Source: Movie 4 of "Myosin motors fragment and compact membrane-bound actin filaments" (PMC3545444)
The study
The authors build a cell-free "minimal actin cortex", in which biotinylated actin filaments are coupled through neutravidin to a glass-supported lipid bilayer containing biotinylated lipids. They add synthetic bipolar filaments of rabbit skeletal muscle myosin II (myofilaments, typically 500-600 nm long) and study how these interact with the actin.

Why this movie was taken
It belongs to the single-molecule part of the work. Myofilament concentration was reduced so that individual myofilaments could be followed on sparse, low-density actin. Rabbit actin filaments are labelled and stabilised with Alexa-488-phalloidin (green); myofilaments carry Alexa-647 (red); overlap looks yellow. The assay buffer has low, enzymatically regenerated ATP (0.1-1 µM; the exact value for this movie is not given). Two-colour TIRF microscopy, one merged panel, a small crop around one filament, with parts of other filaments at the edges. Images every 200 ms, 668 frames, 2.2 min in total; some file frames may be duplicates. No clock or scale bar is visible in the frames shown.

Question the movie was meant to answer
How do a single myofilament and a single membrane-bound actin filament behave over time when they interact?

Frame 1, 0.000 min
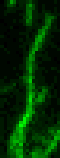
This is a stripped-down cell cortex with two working parts: actin filaments tethered to a fluid lipid bilayer through biotin-neutravidin links, and bipolar myosin II myofilaments carrying many motor heads at each end. Heads bind actin and, powered by ATP, step toward its barbed end. A skeletal myosin head normally spends little of its cycle attached, but ATP is what releases it from actin. At the low ATP used here, heads should stay bound longer, so a myofilament can keep hold of one filament while it moves. Because the lipid anchors can diffuse, the membrane probably resists sliding as drag rather than as a rigid hold. Phalloidin suppresses actin turnover, so shortening or breakage would point to mechanical force rather than ordinary depolymerisation. The experiment asks what one motor assembly does to one such filament.

At the start, no myofilament signal is detectable on the actin, so this serves as a motor-free reference. The main filament lies in the TIRF field as a continuous, gently bent line, consistent with attachment along the membrane. Its lower part is brighter and seems to fork, probably where another filament overlaps it; a short actin piece lies alongside. The label does not reveal which end is barbed.

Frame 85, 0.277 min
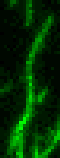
The actin is still without a motor: no myofilament signal appears, so the movement over these 17 seconds is most likely thermal. The main filament keeps its path and continuity, suggesting that its biotin-neutravidin links, and probably the overlapping actin at its lower part, restrain it along most of its length. Its upper end is freer. The last stretch dims and blurs within a few seconds, then sharpens again at nearly its original length, so actin was not lost; the end probably swings sideways or lifts briefly out of the thin TIRF field.

Short or loosely held actin moves more. The piece beside the main filament blurs and reappears in almost the same place, as if tethered at one point, and faint actin near the lower right changes orientation back and forth without net travel. This sets the baseline: motor-driven change should be directional or lasting, whereas brief dimming of an end should not be read as shortening.

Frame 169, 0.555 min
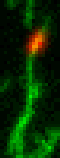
A single myofilament docks on the filament near its freer upper end, and the approach is visible. At 0.542 min a dim myosin signal appears to one side of the filament, clear of the actin and farther from the free end. At 0.548 min it is smaller than the final signal and overlaps the filament, and by 0.555 min it is at full strength a little nearer the end. The myofilament therefore arrived from solution, not along the actin, and was caught within about a second as some of its many heads bound. It may have touched with one tip and then lain down.

The docked myosin signal is elongated along the actin. Heads from both halves could then reach the same filament, although their opposite orientations mean that only one half is properly aligned to step toward the barbed end.

The actin below keeps its path, and a faint stretch still extends past the motor, so no sliding, buckling or breakage is evident yet. The short side piece had already moved against the main filament before the motor appeared, so that shift is probably thermal.

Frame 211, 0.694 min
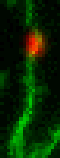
The myofilament stays bound for the whole 8 seconds, and the filament's free end bends at it. Just after docking, the end runs past the motor as an oblique, nearly straight continuation of the filament. From about 0.59 min the actin overlapping the motor bows out along one flank, and beyond it the end turns back and by about 0.64 min reaches toward the second filament above. The motor turns with it, by roughly 25 degrees, until nearly in line with the actin below. Heads from both halves pulling on the same short stretch could force such a bend, although the end also swung before myosin arrived, so a thermal swing pinned by the motor remains possible.

With micromolar ATP or less, each head probably waits a substantial fraction of a second to seconds for the ATP that releases it, so some heads are always attached. Net movement toward the lower part of the filament is slight, about a tenth of the motor's own length.

Actin signal at the docking site falls after myosin arrives, so myosin is not leaking detectably into the actin channel. Below the motor, the actin stays continuous and unbuckled, and the short side piece still flickers as before.

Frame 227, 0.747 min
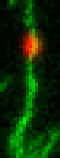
The myofilament stays bound for another 3 seconds and shifts sideways rather than along the filament. It moves across the filament's line by about a sixth of its own length, well beyond its frame-to-frame jitter, while its advance along the actin is only about a quarter of that. Several heads probably stay attached while the loosely held end of the filament carries the motor with it.

Actin overlaps the motor mainly along one flank. That stretch is bowed at first and straighter by the end, so the sideways shift probably reflects motor and filament end realigning together. Actin is visible beyond the motor throughout, and by 0.747 min it nearly joins the second filament above. Whether the two touch or merely overlap cannot be resolved.

Below the motor, the actin brightens intermittently on one side, probably where the mobile short piece overlaps it, so this is not evidence of buckling. The actin shows no break.

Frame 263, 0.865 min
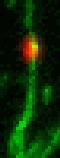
The myofilament begins to travel along the filament: over these 7 seconds it advances steadily toward the lower part by about a sixth of its own length. That is more than ten times its frame-to-frame jitter. The bright bend in the actin below stays put, so this is not field drift, and slow stepping limited by scarce ATP is the likeliest cause. Actin overlapping the motor becomes brighter and more compact on one flank, which could be the bent end being gathered there or lying closer to the glass.

Beyond the motor, actin still reaches toward the second filament, and the strand below stays unbroken.

The short actin piece also comes loose. Its signal spreads out beside the main filament, then by 0.826 min a separate piece lies to one side and turns until nearly parallel. It has probably diffused free, as it has no visible contact with the motor. The main filament it leaves behind is thinner, dimmer and straight, which supports the view that the earlier side brightening was overlap rather than buckling.

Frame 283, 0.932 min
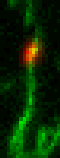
The myofilament keeps its grip and speeds up, covering another sixth of its own length toward the lower part of the filament in about 4 seconds, where the previous similar advance took 7. The bright bend in the actin below does not move with it, nor does the second filament above, so field drift is excluded and directed stepping is the likeliest cause.

As the motor moves off, the actin beyond it separates in two. A faint stub leans out past the myosin to one side, while the upper actin ends out of line with it across a dark gap. The upper actin is therefore probably a second filament, and the stub the main filament's free end, pulled or swung clear of it. A break seems less likely, since the ends are offset rather than pulled apart along one line. The motor swings by about 20 degrees with the stub, as if end and motor pivot together. Actin at the motor also becomes brighter and more compact.

The short piece drifts farther away and out of view, confirming that it had come loose; the lower-right actin still reorients without myosin.

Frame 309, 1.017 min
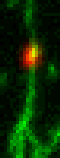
The myofilament travels another sixth of its own length toward the lower part of the filament within about 5 seconds, most of it in the first 4, while the bright bend below stays in place. The direction is unchanged for a third interval and the displacement is far above the jitter, so stepping along the actin is the best explanation. The bright patch of actin at the motor moves along with it. The stub beyond the motor dims and appears shorter, then faint signal reappears there, pointing toward the upper filament. Its free tip is evidently still pivoting and fluctuating in the TIRF field.

Two events involve no myosin. The loose lower-right actin swings over in stages and meets the main filament by 1.004 min, forming a branch-like junction. This is probably thermal motion producing an overlap, not a real branch, as no branching protein is listed. A small actin piece, probably the one that came loose earlier, drifts back in beside the motor without visible contact. The main filament stays continuous and unbuckled.

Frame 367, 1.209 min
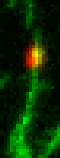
The myofilament keeps its grip but pauses: from about 1.02 to 1.19 min, some 10 seconds, it makes no net advance after nearly 20 seconds of steady travel. The actin gathered at it also hardly changes. The motor is probably held by long-lived, ATP-starved attachments, perhaps with heads of the two halves pulling against each other, or it has met an obstacle such as a membrane anchor; the frames cannot tell these apart. It still tilts back and forth, so it is not rigidly fixed.

In the last second the motor starts to shift again, sideways and slightly toward the lower part. By 1.209 min the actin signal overlaps more of its length, which could be closer alignment or further gathering. The free stub beyond the motor fades and returns, without lasting shortening.

The branch-like junction has come apart by 1.050 min, supporting transient overlap. The small actin piece moves down past the motor and repeatedly approaches the main filament below it, probably by diffusion. The main filament stays continuous, with no clear buckle.

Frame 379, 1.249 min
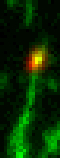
The myofilament moves again after its pause, advancing about a sixth of its own length in only 2.4 seconds, its fastest stretch so far. It also swings sideways and leans over with the free stub from 1.229 min, by about 20 degrees, again as if the two pivot together. A release of whatever had held the motor could explain the sudden swing and renewed travel together, but that is a guess.

Actin gathers at the motor at the same time: the overlapping signal rises by more than a third and becomes more central and compact. The part of the motor lying off the actin shows little actin signal, so this is not simply myosin signal leaking into the actin channel. If heads are drawing in the free end, actin could fold or double up there; a small loop is not resolved, and brightness could also rise if the actin sat closer to the glass.

The stub shows clearly at 1.242 min and fades by 1.249 min, so lasting shortening of it is not established. The small actin piece lies off to one side of the main filament, which remains continuous, with no visible buckle below the motor.

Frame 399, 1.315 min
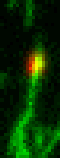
The travelling myofilament comes up to the small loose actin piece, which is probably captured beside it. Until about 1.30 min the piece hovers as a separate object next to the thin strand just below the motor. At 1.308 min it is no longer distinct, and the first stretch of strand below the motor brightens at once, over about the length of the piece. The actin gained at the motor and this stretch is of the same order as the signal of the piece. The simplest reading is that the piece has lain down along the filament, held by free myosin heads or by overlap. A fold of slack actin pushed ahead of the motor could look similar, but would not explain why the loose piece vanishes at the same moment.

The motor advances a further fifth of its own length in 4 seconds, while the upper filament's end stays put. Before the piece disappears, the actin over the motor is already about three times brighter than soon after docking, so some gathering of the filament's own end is also likely. The faint stub still extends beyond the motor. The main filament remains unbroken, and the lower-right actin keeps rearranging without myosin.

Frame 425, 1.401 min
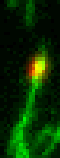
The myofilament advances another fifth of its own length in 5 seconds, closing on the bright stretch of actin at its lower edge. The lower limit of that stretch stays almost in place while the motor moves toward it, and actin signal over the motor rises further. This fits a short piece lying along the filament, which the motor is starting to overrun, better than slack pushed ahead, which should travel with the motor. No separate loose piece is visible any longer, consistent with capture. A small fold cannot be excluded, since none could be resolved; from 1.344 min a faint shoulder also flanks the stretch on one side.

The motor leans with the free stub again, while the upper filament's end stays put, so the advance is not drift. The stub fades and returns but still reaches past the motor, so it has not been fully drawn in.

Below, the filament runs slightly straighter toward its bright bend, which argues against compressive buckling there, and it remains unbroken. The lower-right actin swings and briefly blurs without myosin, probably thermally.

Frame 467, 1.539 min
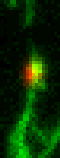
The myofilament keeps advancing, by nearly a quarter of its own length in 8 seconds, and actin swings out from its lower flank. Through about 1.493 min the actin leaves the motor as a fairly bright, narrow strand. From 1.50 min part of this signal leaves the line of the filament and forms a side bulge, present in nearly every frame for the last 2 to 3 seconds, while the strand itself becomes dimmer and thinner. The motor turns upright as this happens.

A short actin piece held at the motor by one end, with the other end swinging free, would give this shape and would dim the strand as it left. That fits the piece that disappeared into this stretch earlier. Slack from the filament itself, pushed out sideways as heads draw actin through, could look the same.

The bright bend below and the upper filament's end hardly move, so the net travel is real. A faint stub persists beyond the motor, so the free end has not been fully drawn in. The filament remains continuous, while the lower-right actin touches it, parts and touches again without myosin, probably thermally.

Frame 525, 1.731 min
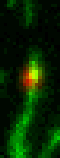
The actin bulge at the motor's lower flank proves lasting but reversible. It persists to about 1.65 min, roughly 9 seconds in all, then folds back into the line of the filament. By 1.67 min the strand below the motor is straight and brighter, and between about 1.68 and 1.70 min the extra brightness sits a short way ahead, partly separated from the motor by a dimmer gap. The extra actin was therefore not lost but realigned along the strand. This suits a short piece lying alongside the filament and swinging about a loose attachment, better than slack that relaxed. At the end of the interval flank signal begins to return. The actin overlapping the motor stays bright and compact.

The motor advances about a quarter of its own length in 11.5 seconds, more slowly than before, while the upper filament's end stays put. The free stub has moved down too and the gap above it is wider, so motor and end are probably drawn along together. The filament remains unbroken. The lower-right actin's faint link to it disappears without myosin there.

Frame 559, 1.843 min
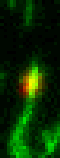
The myofilament speeds up again, covering about a third of its own length in 6.7 seconds, and the actin lying just ahead of it is gathered in. Between about 1.73 and 1.78 min the side bulge returns at the motor's lower flank. It then disappears, and as it goes the actin overlapping the motor grows brighter by about a fifth and longer. The motor has probably caught up with the loosely held actin and drawn it against itself, whether this is the captured short piece or a fold of the main filament.

The free stub retreats with the motor, while the upper filament's end stays put, so field drift is unlikely. Motor and free end are thus probably travelling together, as if heads stepping toward the lower part drag the stub behind.

The actin between motor and bend shortens without visible buckling. Alternatively, the whole filament could be sliding along its own path past the bend, carrying the motor with it; the lower end is out of view. The filament remains unbroken. By 1.843 min the lower-right actin swings back toward it, without myosin there.

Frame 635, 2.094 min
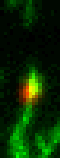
The myofilament keeps its grip and advances about two more pixels toward the lower bend. It took 15 seconds, against under 7 for the previous similar shift, so travel has slowed. The free stub retreats by a similar amount and the gap to the stationary upper filament widens, supporting the view that motor and free end travel together.

Myosin now lies more to the leading side, while the brightest actin overlaps and trails it, clearly brighter than the single strand ahead. One explanation is that heads in one half step toward the barbed end, which would then lie down the filament, while the other half holds and drags the trailing actin, packing it into a short fold. No loop is resolved, and channel misalignment could exaggerate the offset. A faint bright patch on the strand ahead does not move down with the motor, which weakens my earlier alternative of whole-filament sliding, though it flickers.

The strand stays straight and unbroken. The lower-right actin swings away and partly back without myosin.

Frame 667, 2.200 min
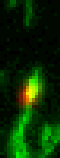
The myofilament still grips the filament in these last 6.4 seconds and keeps moving, by about a ninth of its own length, slowly but several times farther than its jitter. The upper filament's end stays put. Slow travel is expected if scarce ATP limits head release and trailing actin adds drag.

Bright actin remains packed beside and behind the myosin, and the stub still trails from it, leaning away from the strand ahead at 2.164 min and again at the end. This persistence fits one set of heads stepping down the filament while another retains the dragged end, keeping it bent or folded. The fold remains inferred: no loop is resolved, and closer contact with the glass could also brighten this actin.

The strand ahead stays continuous and unbuckled. Since docking, one motor has therefore held on for about 1.65 minutes, apparently drawing the free end along and probably compacting it, with no break established. The lower-right actin keeps changing shape without myosin.

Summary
Actin filaments lie on a fluid bilayer through diffusible biotin-neutravidin links. Until about 0.54 min the main filament has no myosin and shows only thermal motion. One myofilament then arrives from solution at its side, docks near its freer end by 0.555 min and holds on to the last frame, about 1.65 min. Scarce ATP should slow head release and so lengthen this attachment.

The filament's end bends at the motor within a few seconds, from about 0.59 min. From about 0.75 min the myosin travels toward the lower bend, by some 2.5 times the length of its own image, while the bend and the upper filament stay fixed. Taking usual myofilament lengths, this is probably 20 to 30 nm per second. The rate varies: travel stops for about 10 seconds (1.02 to 1.19 min), is fast until about 1.43 min and later mostly slower. The free end follows, so the visible filament shortens by about half. A loose actin piece probably joins the filament at 1.308 min; flank bulges follow at 1.50 to 1.65 and 1.73 to 1.78 min, and the actin ends packed beside and behind the myosin. The likeliest cause is heads stepping down the filament while dragging and bending its end.

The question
The movie answers in good part. It clearly shows lasting binding and directional travel, with the free end retreating (0.747, 1.209, 1.539 and 2.200 min against 0.000 min). Compaction is well supported: allowing for bleaching, the total actin signal ends close to its value before docking although the visible length has halved, so actin was packed rather than lost. The strand ahead stays connected and straight, and I saw no break.

It does not resolve a fold, filament polarity or which heads are working. Whole-filament sliding past the bend is unlikely, since it should have removed signal from view, but closer contact with the glass could hide some loss. Part of the brightening from 1.308 min probably comes from the captured piece, not the filament itself. One event cannot establish how often this happens.

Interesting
1. The motor holds on far longer than usual. In a similar membrane-bound network, myosin filaments near ATP depletion had characteristic dwell times up to about 12 seconds and moved at about 0.46 µm per second; the longer dwells were attributed to heads binding from both sides (PMC7175421). Here both halves may hold the same filament and slow it. Confidence is moderate. Polarity-marked actin, with differently labelled halves or single-ended myosin assemblies, would test this.

2. Actin collects behind the motor: from 1.22 min the trailing actin lengthens and its bright centre falls farther back, while the strand ahead does not visibly buckle. Leading heads may keep that strand under tension, with membrane anchors supplying drag. Confidence is moderate for the asymmetry and low for the cause. Varying biotin density or lipid mobility, while measuring integrated actin intensity, would test the cause.

3. The flank bulge leaves, realigns along the strand, returns and is then taken in at the motor as the overlap brightens. A captured short piece fits best, since a loose piece vanished into the same stretch; a fold of slack is possible. Confidence is moderate. If captured pieces are common, single motors could gather fragments as well as compact filaments. Differently labelled fragments would test this.

